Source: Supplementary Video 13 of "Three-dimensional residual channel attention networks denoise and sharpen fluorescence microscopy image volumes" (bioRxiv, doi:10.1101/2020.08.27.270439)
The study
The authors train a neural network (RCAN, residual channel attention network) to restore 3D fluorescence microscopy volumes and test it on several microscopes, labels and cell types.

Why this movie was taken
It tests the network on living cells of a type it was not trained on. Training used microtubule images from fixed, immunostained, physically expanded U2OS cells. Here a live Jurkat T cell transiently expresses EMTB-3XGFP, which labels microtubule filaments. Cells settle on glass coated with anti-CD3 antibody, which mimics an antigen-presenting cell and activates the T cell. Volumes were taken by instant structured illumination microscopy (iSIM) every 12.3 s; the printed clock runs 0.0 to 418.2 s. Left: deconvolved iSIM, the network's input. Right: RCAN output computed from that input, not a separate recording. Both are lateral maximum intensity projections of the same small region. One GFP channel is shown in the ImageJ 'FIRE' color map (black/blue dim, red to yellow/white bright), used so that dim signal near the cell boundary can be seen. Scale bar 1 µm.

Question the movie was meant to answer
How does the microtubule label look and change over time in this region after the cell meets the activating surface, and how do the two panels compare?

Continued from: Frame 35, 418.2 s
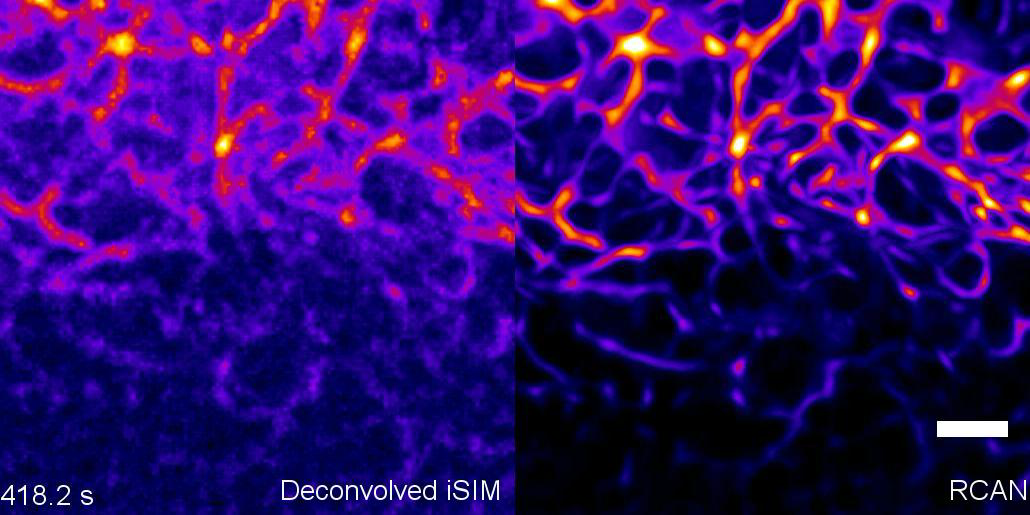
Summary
The T cell flattens onto the activating glass while its microtubules rearrange behind a margin that is first its flank and later the edge of its dense body. Motors, actin flow and plus-end growth probably all act on them, but only EMTB-3XGFP is visible. A side view of the same cell (companion movie) shows the microtubule-rich foot widening from about 7 µm at 36.9 s to 15.7 µm at 184.5 s, then holding, while a thin, dim lamella spreads beyond this field and stays. At 0.0 s thick radial bundles run from a node to the edge. A dim loop bows into a bulge high on the flank by 24.6 s and is lost by 61.5 s. The network opens into a sparser fan by 110.7 s, and a tip then hooks at the margin, suggesting buckling. A shallow lobe forms by 172.2 s and slips back by 209.1 s. Between 184.5 and 221.4 s the long track unzips and folds, so arcs and edge-parallel bundles replace much of the radial fan. A wide loop opens in the lamella by 270.6 s, dense haze fills up to it by 307.5 s and withdraws by 319.8 s. Edge filaments gather into a cable (332.1 s), fork (356.7 s) and largely weaken by 418.2 s, while faint strands and haze persist well beyond.

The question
The movie answers this partly. The label shifts from thick radial tracks (0.0, 110.7 s) to curved, edge-parallel ones (221.4 s), then a dimmer, finer mesh (307.5, 418.2 s), as faint label accumulates outside the dense margin. Overall brightness fluctuates between frames, and late background rises as the network dims, so brightness alone is not filament number. The panels agree on the main tracks throughout; RCAN removes grain and separates filaments. Agreement weakens modestly late, beyond the dense margin: RCAN suppresses the lamella's haze, and at 418.2 s it breaks a rounded outline that the input shows. Because RCAN is computed from the input, and no independent reference is shown, its extra filaments cannot be verified. Without an unstimulated cell, the changes cannot be attributed to activation.

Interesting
1. Radial microtubules hook, fold and become edge-parallel (110.7–221.4 s) as the cell flattens. Inward actomyosin flow could bend and sweep them; dynein pulling or the body's change of shape are alternatives. Confidence is moderate for reorientation, low for cause. Image F-actin alongside microtubules in full volumes, then inhibit Arp2/3, myosin II or dynein separately.

2. Dim loops form repeatedly beyond the bright margin. The first stands about 5.5–7.5 µm above the glass, within a flank bulge; later ones lie mostly within about 2 µm of it, with label continuing outside them. They are probably microtubules that keep growing and buckle within the lamella, as reported for many microtubules reaching the periphery of Jurkat cells (PMC7817182). A second cell in the same study shows loops well inside its labelled edge. Confidence is moderate to high that most late loops are not the cell's front, lower for the first. Add a membrane marker and EB3.

3. Bundles separate, and later lose contrast while haze remains. Sliding, depolymerisation, movement in depth, bleaching or light damage could contribute. Confidence is high for the visible loss, low for mechanism. Track photoactivated tubulin marks in full volumes, reduce the light dose, and compare tubulin staining in cells fixed at matched times.

